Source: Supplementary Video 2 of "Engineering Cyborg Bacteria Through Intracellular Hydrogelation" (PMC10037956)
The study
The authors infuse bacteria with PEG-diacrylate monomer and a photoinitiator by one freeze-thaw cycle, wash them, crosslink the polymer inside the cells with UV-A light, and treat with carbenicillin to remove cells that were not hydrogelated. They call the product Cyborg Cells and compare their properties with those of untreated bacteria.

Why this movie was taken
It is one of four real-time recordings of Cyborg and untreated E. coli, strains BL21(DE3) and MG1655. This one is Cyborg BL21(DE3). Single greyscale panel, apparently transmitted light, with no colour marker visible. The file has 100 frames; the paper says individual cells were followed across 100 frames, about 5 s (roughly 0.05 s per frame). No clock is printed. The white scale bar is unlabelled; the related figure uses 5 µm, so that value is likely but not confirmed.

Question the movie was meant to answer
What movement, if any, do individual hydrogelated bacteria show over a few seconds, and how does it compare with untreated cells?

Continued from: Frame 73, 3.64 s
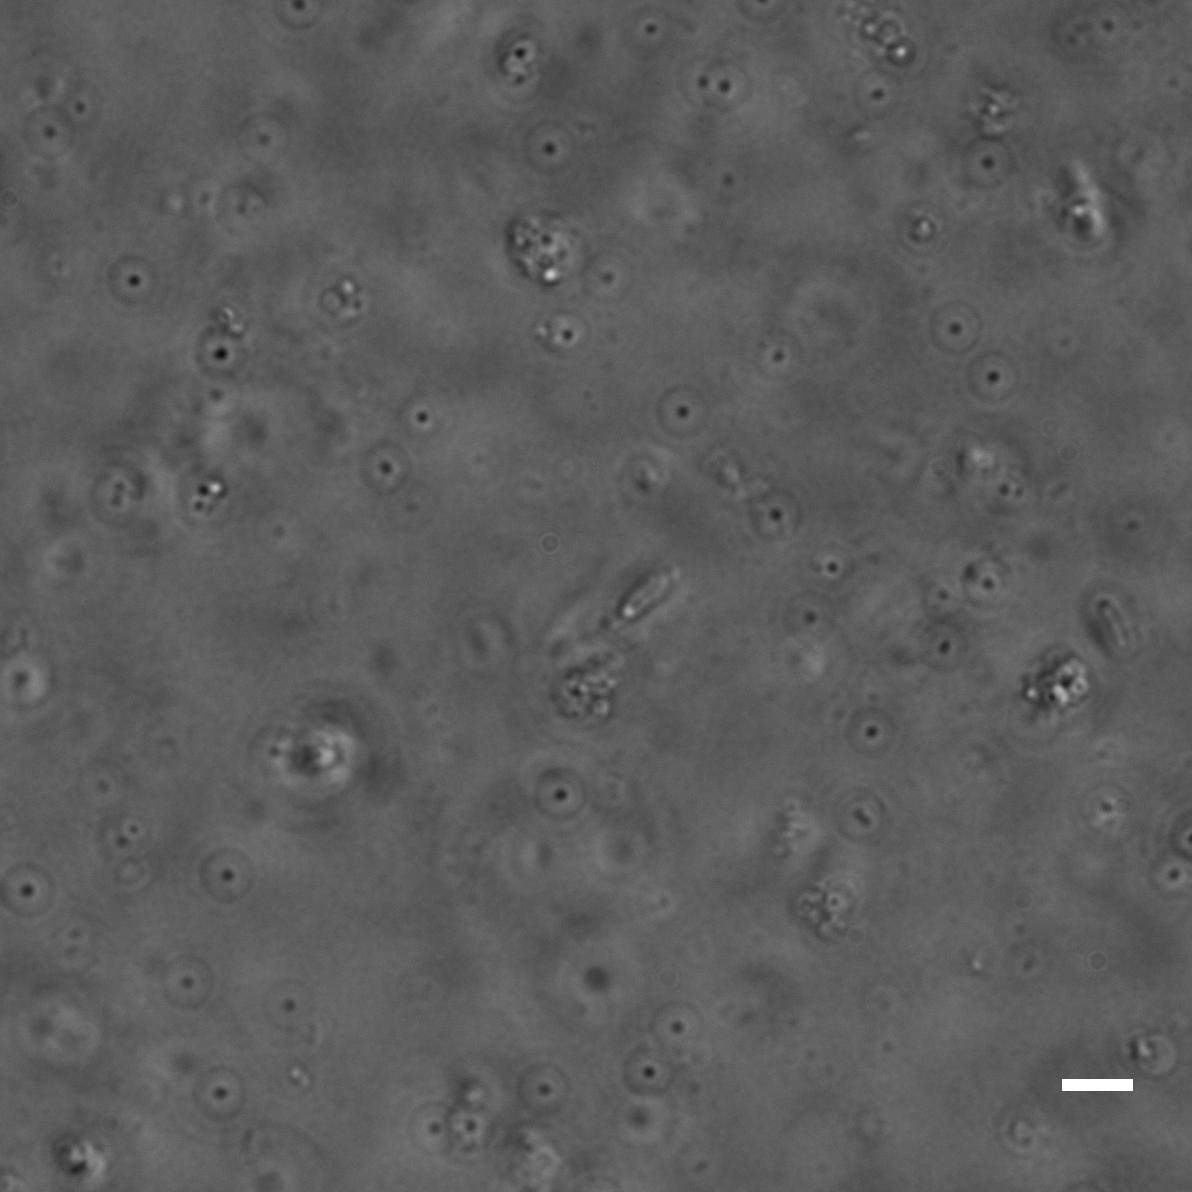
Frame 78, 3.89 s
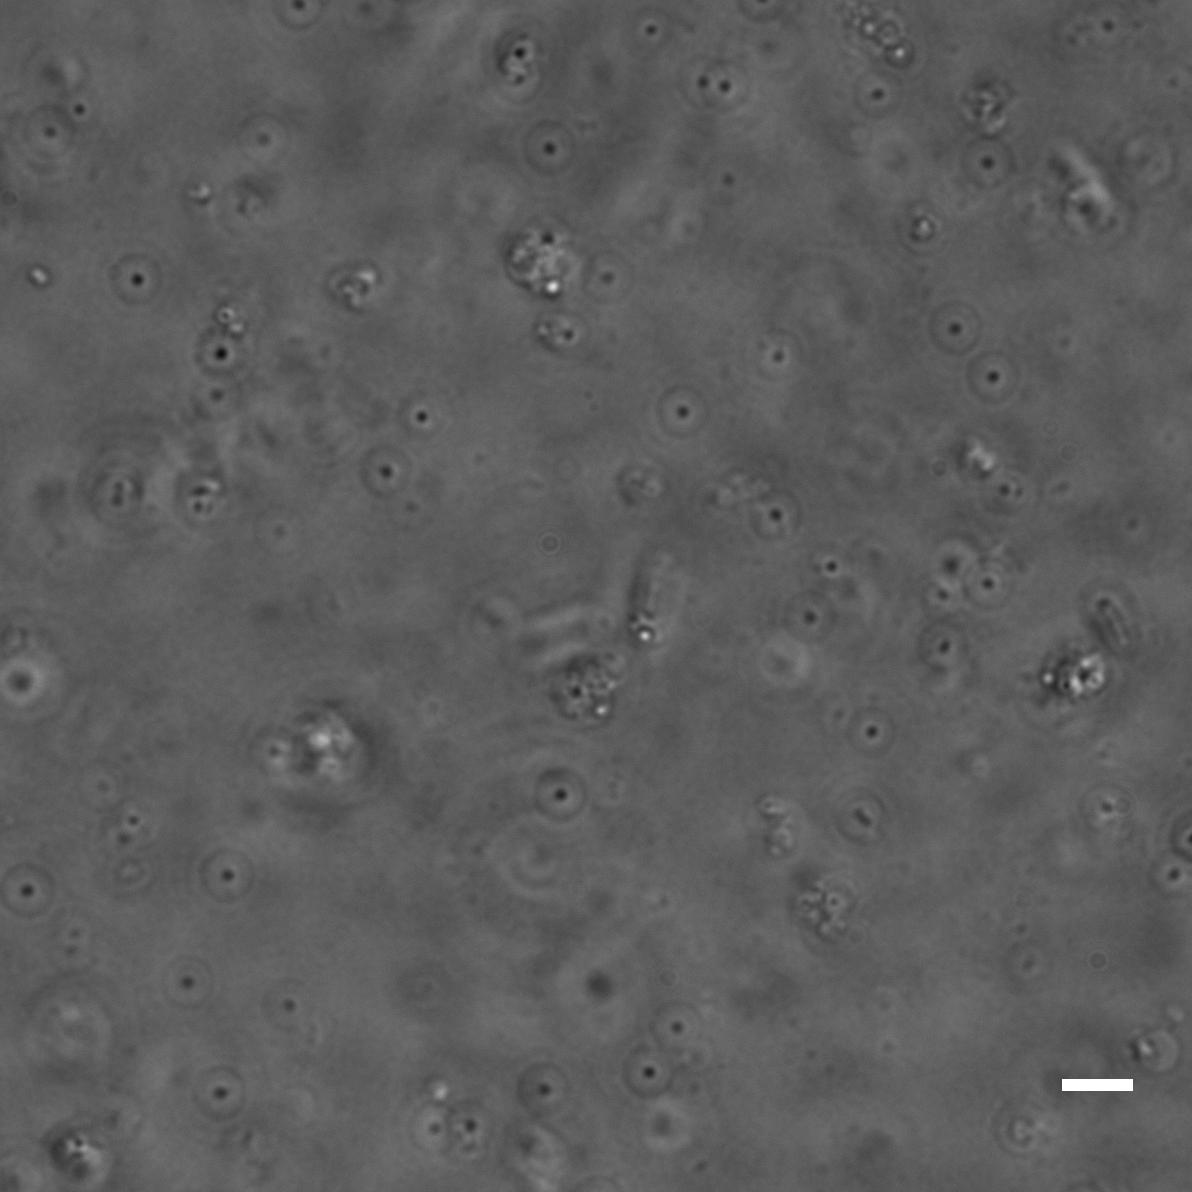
The free bacteria keep turning and wandering passively, and none swims. The tilted rod steepens by roughly 40°, turning the same way through 3.84 s and then nearly stopping. Its far end blurs while granular material comes into view around the near pole, which becomes a bright, compact spot, so the rod is probably also tipping through depth. That pole moves almost 2 µm, further than in recent intervals, so the rod is moving freely rather than swinging about a fixed end. A free rod this long should diffuse only about 10° in this time, so longer true intervals or local stirring remain likely.

The defocused bacterium beside it turns the opposite way, toward level, and becomes a pair of faint streaks. Opposite turns in close neighbours argue against one shared swirl, though more complex stirring is possible.

The clump beside the flat rod stretches in outline by 3.74 s, then rounds again and shifts over 1 µm, as an irregular aggregate would on turning. The flat rod and most cores stay put.

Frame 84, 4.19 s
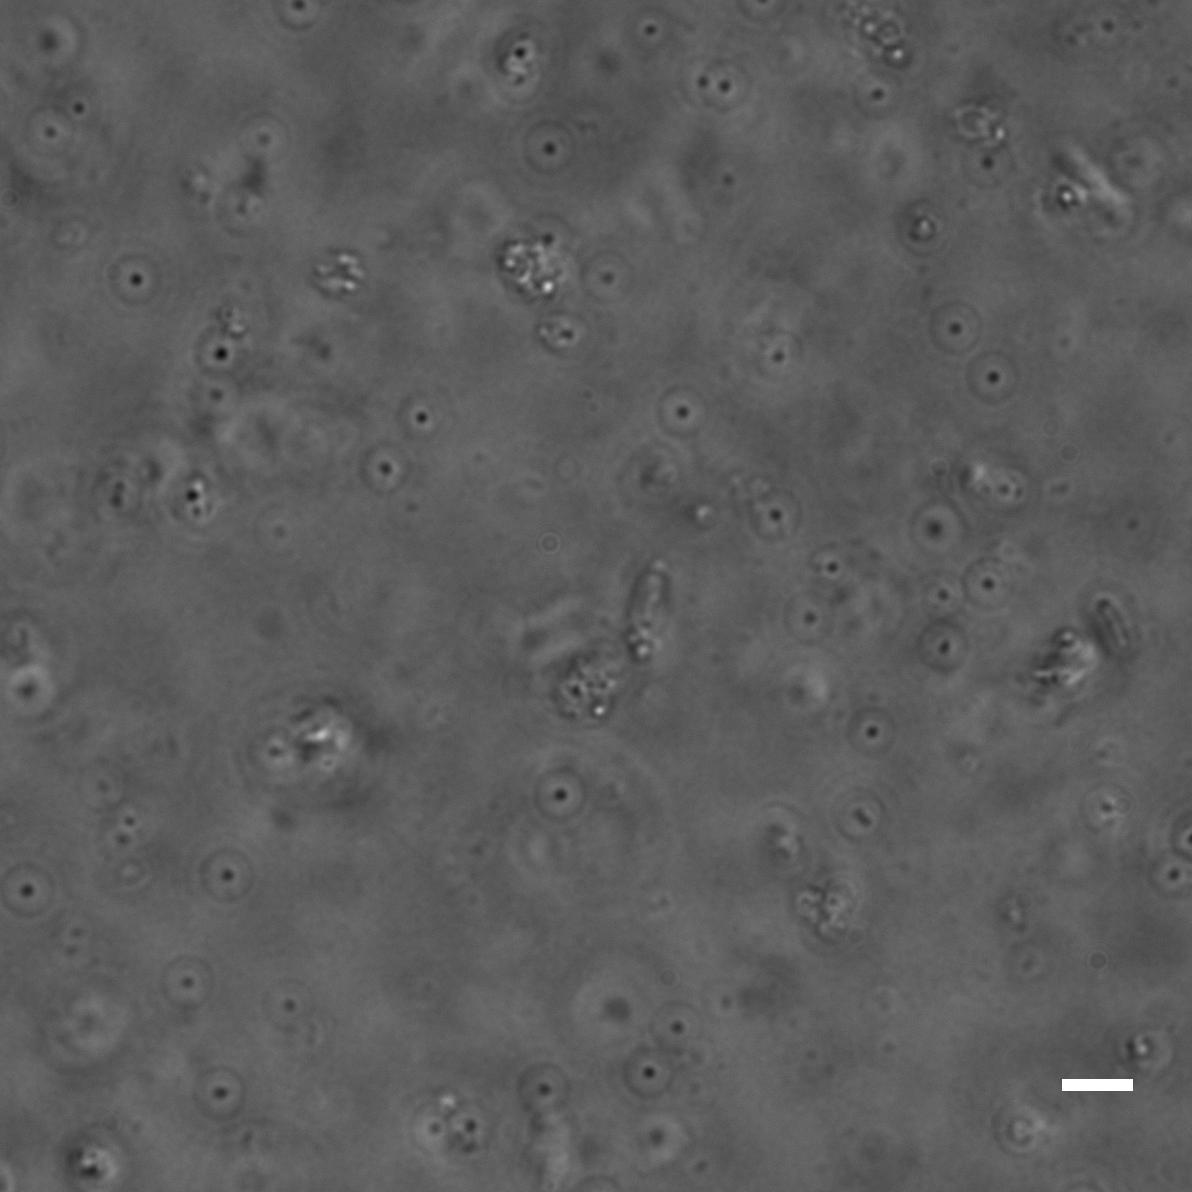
The free bacteria keep tipping and wandering passively, and none swims. The tilted rod largely keeps its steep angle while its far end returns to focus from about 3.99 s, so it has levelled along its length; its near end shifts only about 1 µm. Its outline, including granular material at that end, now spans roughly 6-7 µm if the bar is 5 µm. The shaft alone is still about 4-5 µm, as in earlier level views, so the extra length is debris or a second small body at the near pole, not growth.

The defocused bacterium beside it turns about 20° by 4.09 s, then partly turns back and shortens: rocking, not rotor motion.

A dark defocused body drifts about 2 µm in broadly one direction, too briefly to call a run. A small cluster shifts about 1.5 µm, mostly by 4.09 s, and opens into a rosette, so aggregates still travel comparably. Most cores stay put.

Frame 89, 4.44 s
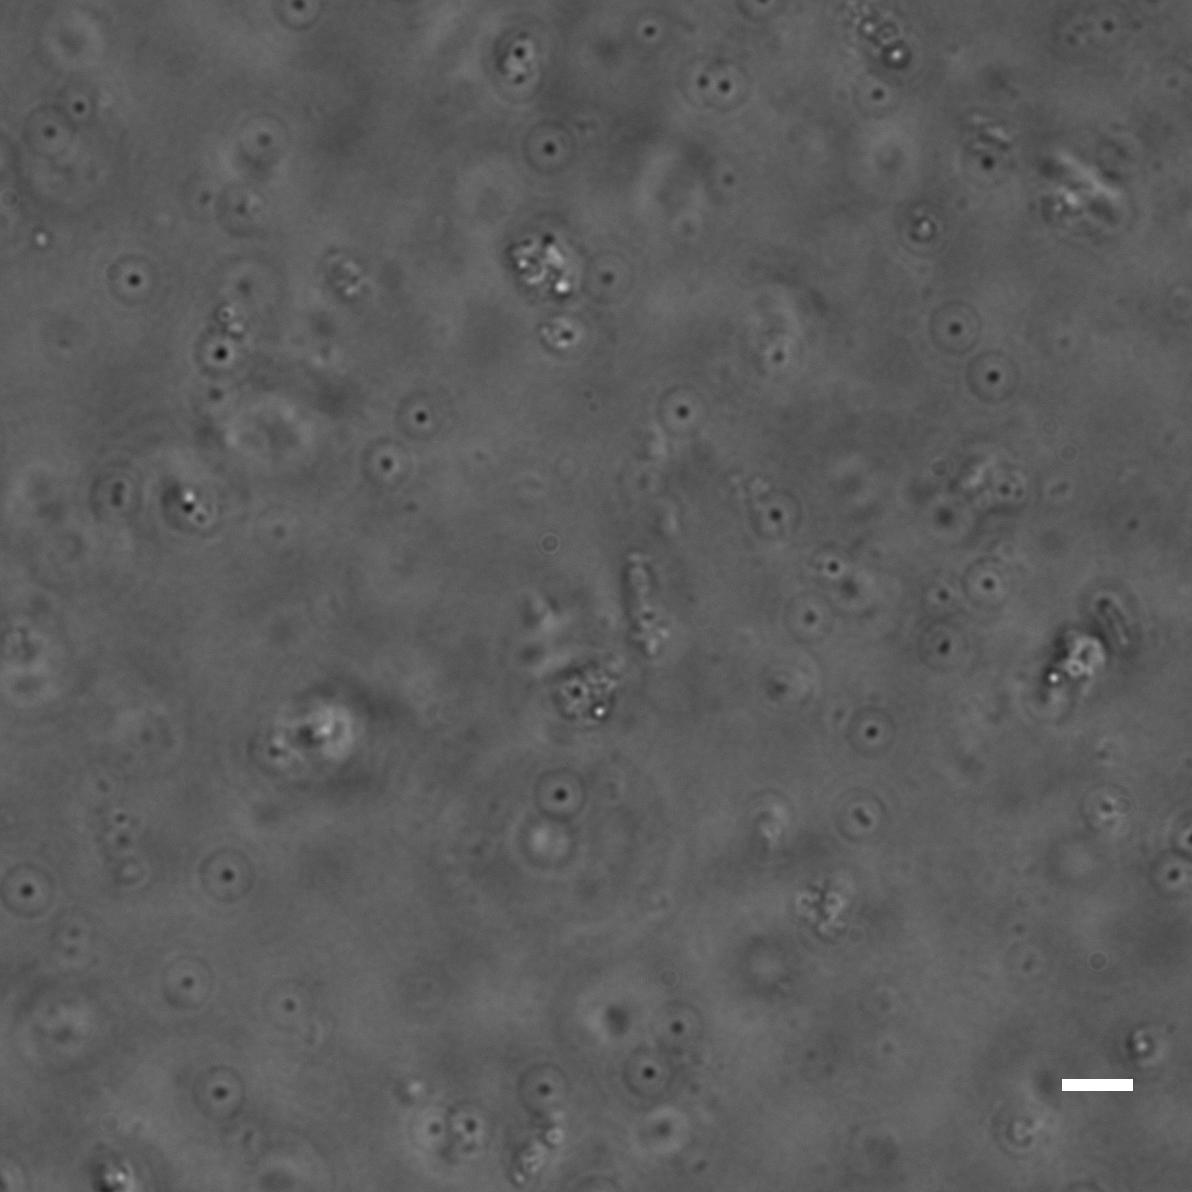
The bacteria and aggregates remain passively driven, with no run by any cell. The tilted rod swings about 20°, passing vertical to lean the other way. Its outline stays 6-7 µm long because granular material remains in view at its lower end. By 4.44 s it looks knobbly along its length, so debris may coat more of the cell than that pole. Drag from such debris makes its rocking weak evidence about single-cell motors.

The small rosette narrows as it turns edge-on by 4.29 s, then partly reopens and blurs, shifting less than 1 µm. Turning with little travel is what Brownian buffeting gives a free aggregate, although this turn is quick at the nominal timing.

A defocused body near a stationary core darkens around 4.34 s, then becomes a bright disc by 4.44 s, probably changing depth or tipping. The core, flat rod and most other cores stay put, so these changes are local rather than stage movement.

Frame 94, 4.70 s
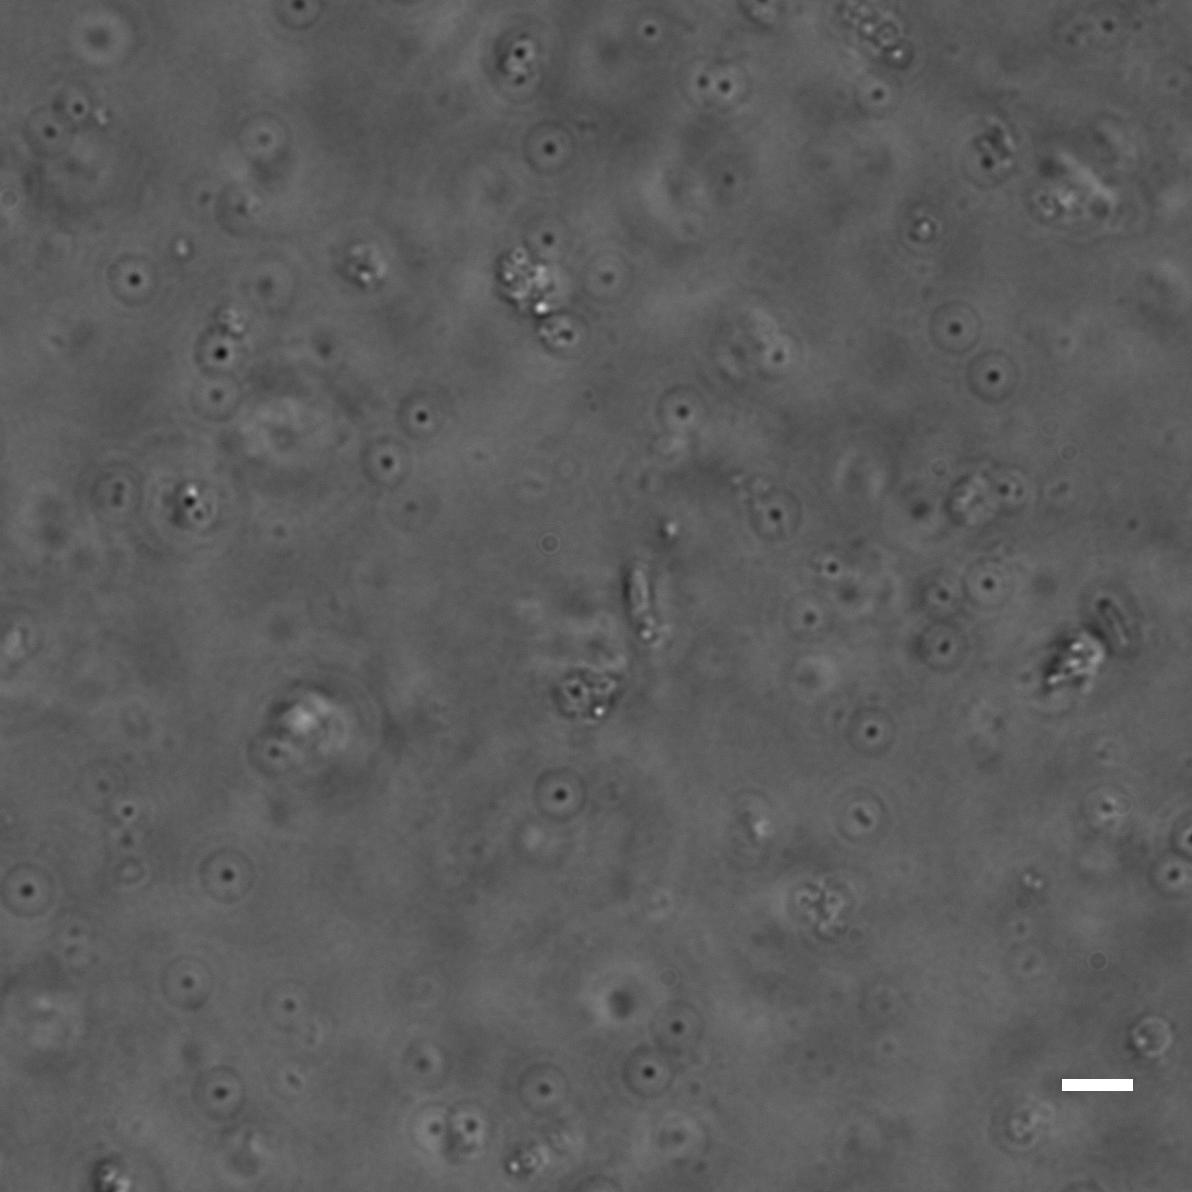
The bacteria and aggregates keep rocking and turning passively; with nearly the whole recording seen, no cell has made a sustained run. The long rod leans roughly 15° further by 4.60 s, then swings back by 4.70 s while its granular lower end shifts about 1 µm or less. From 4.49 s it shows a smooth shaft about 4 µm long, with granules concentrated at that end. This favours one cell, or two joined cells, carrying debris at one pole, and argues against debris coating most of its length. Debris there would add drag and could make that end the pivot without a glass anchor.

The large cluster above turns and shifts over 1 µm, partly uncovering a core that stays put, so that overlap was not firm attachment. A smaller cluster moves about as far. Such passive travel fits shared buffeting, but this recording alone cannot show whether the gel changed motility.

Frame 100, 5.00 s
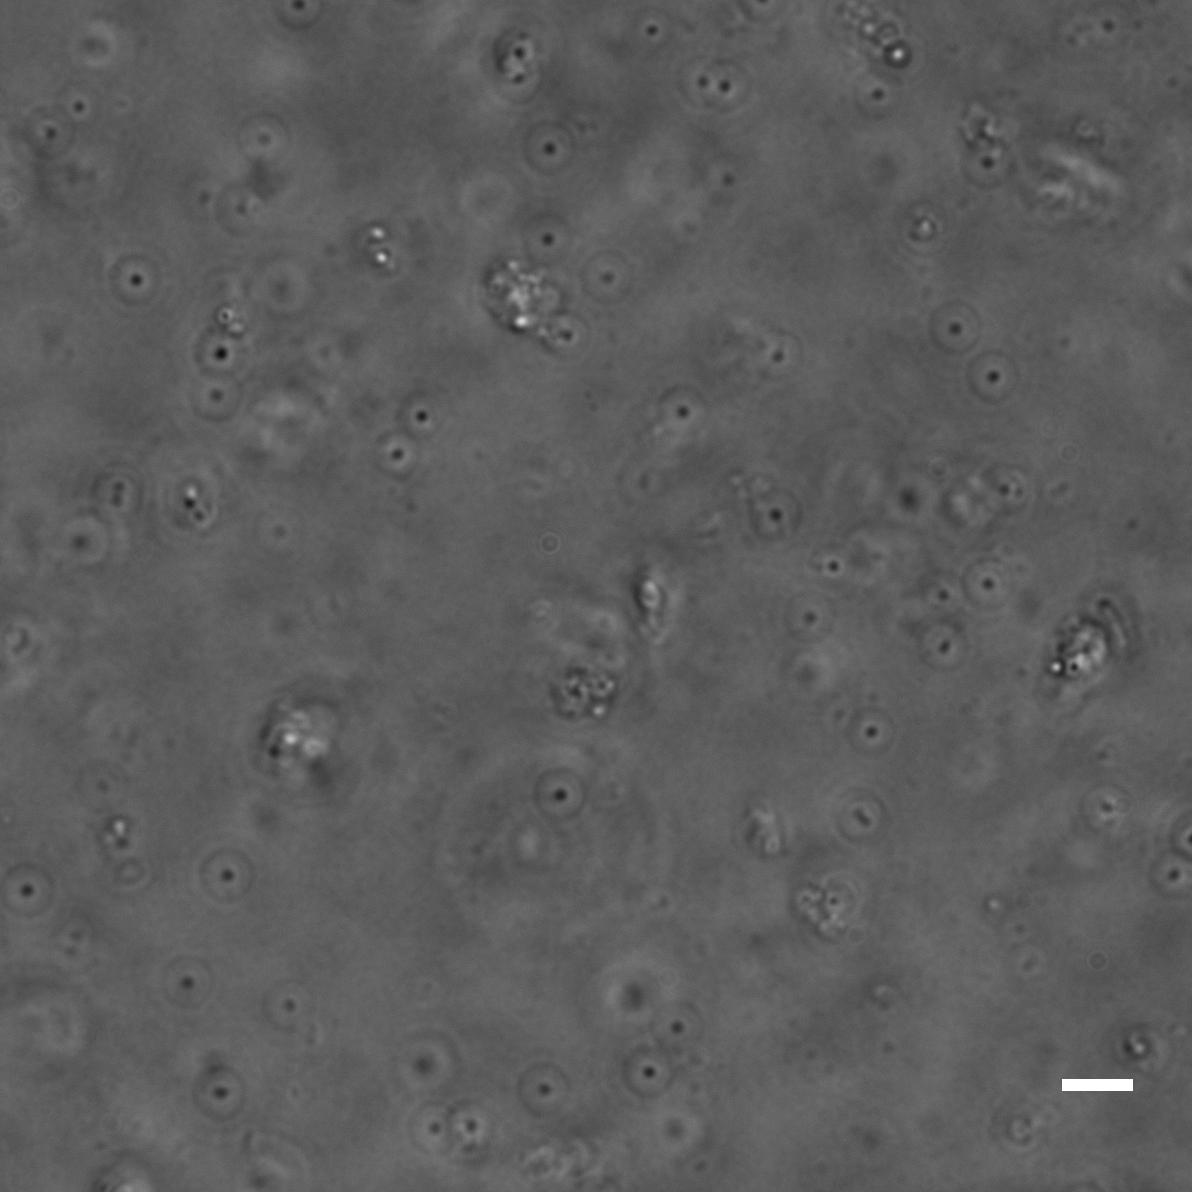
The recording ends with the bacteria still passively driven: across about 5 s, no cell I could follow made a sustained run. The long rod keeps its steep angle until 4.95 s, then shortens to a compact bright body as its granular lower end blurs, probably tipping through depth rather than changing shape.

A compact body above it opens into a short, lobed shape by 4.85 s, then fades into faint streaks about 3 µm away. It moved in one direction from 4.80 s, but levelling and defocus inflate that distance, and it is too brief to call swimming.

One of the cores that crept early on creeps another 0.9 µm while its neighbour stays put, so it is free or loosely held, and thermal motion suffices. The large cluster also shifts about 1 µm, more than diffusion predicts, leaving timing or scale in doubt.

These cells therefore show buffeting without evident propulsion. The study's untreated BL21(DE3) recording likewise shows rods and clusters that rock and wander, with no evident run, so the lack of swimming here cannot be credited to the gel.

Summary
The system is a suspension of *E. coli* whose cytoplasm holds a crosslinked PEG-diacrylate network. From other work, swimming needs intact flagella and an energized membrane, and BL21-type strains are generally reported to lack functional flagella. Without propulsion, cells should only jostle thermally.

From 0.00 to 5.00 s, most compact cores and one flat rod stayed put, probably stuck to glass, while free bodies wandered, turned and changed depth. A long rod rocked without continuous rotation, swinging about 40-45° by 2.42 s and 40° by 3.84 s, and reversing at 4.70 s. Its near pole drifted about 6 µm between 0.96 and 4.19 s with a particle beside it, so the rod is free and carries debris there; glass does not hold it. A dark body retreated about 4 µm from near a stationary core between 2.93 and 3.38 s, its most directed stretch, then turned back by 3.43 s. Clumps also travelled micrometres. Nothing visible reports metabolism, and five seconds is too short to test for division.

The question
Largely answered for this sample: the Cyborg cells show passive-looking wandering, tumbling and rocking, and none I could follow made a sustained run. The stationary cores exclude stage drift, and the dark body's long retreat is only about twice what its own random steps predict.

The study's other recordings supply the comparison. Untreated BL21(DE3) cells and clusters also rock and wander without an evident run, and so do untreated MG1655 cells, many of which are stuck. Their free bodies do not spread clearly faster than those here. The gel therefore causes no visible loss of swimming, because the untreated cells do not visibly swim either. These recordings cannot say whether motors survive hydrogelation; a vigorously motile parent is needed. A rare fast swimmer could still be missed, particularly if the true frame interval exceeds 0.05 s.

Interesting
First, three large clumps end roughly 5-6 µm from their starting positions, in different directions, whereas diffusion predicts about 1-2 µm. The tracked clumps and dark body spread roughly in proportion to time over short lags. Apparent diffusion is about 0.5-1 µm²/s for most large clumps and about 3 µm²/s for the dark body, each nearly ten times the thermal value for its probable size. The untreated recordings also show fast apparent spreading. I am fairly sure this points to calibration, a longer frame interval or a wrong bar length, more than to stirring or propulsion. Rod outlines nearly 2 µm wide also hint that 5 µm may be too long for the bar, although blur widens them. Frame metadata and beads of known size would tell.

Second, some cores move without escaping. One near the upper left wanders within about 1.4 µm and its spread levels off at short times, as a loose tether would give; another keeps creeping, reaching about 1.4 µm by the end; most stay within about 0.1 µm. Adhesion may therefore range from firm to loose, perhaps through surface material or debris; moderately unsure. Longer tracking, then gentle flow, would test it.

Third, compact cores far outnumber recognisable rods. At about 0.7 µm they are narrower than the rods, they also occur in untreated BL21(DE3), and one small tumbling body about 0.4 µm thick took on the same ringed appearance when it defocused. Small debris is therefore at least as likely as upright cells; dirt in the optics is unlikely, because most positions differ between recordings. Confidence is low. Membrane and DNA dyes with focal stacks, in treated and untreated cells, would distinguish them.

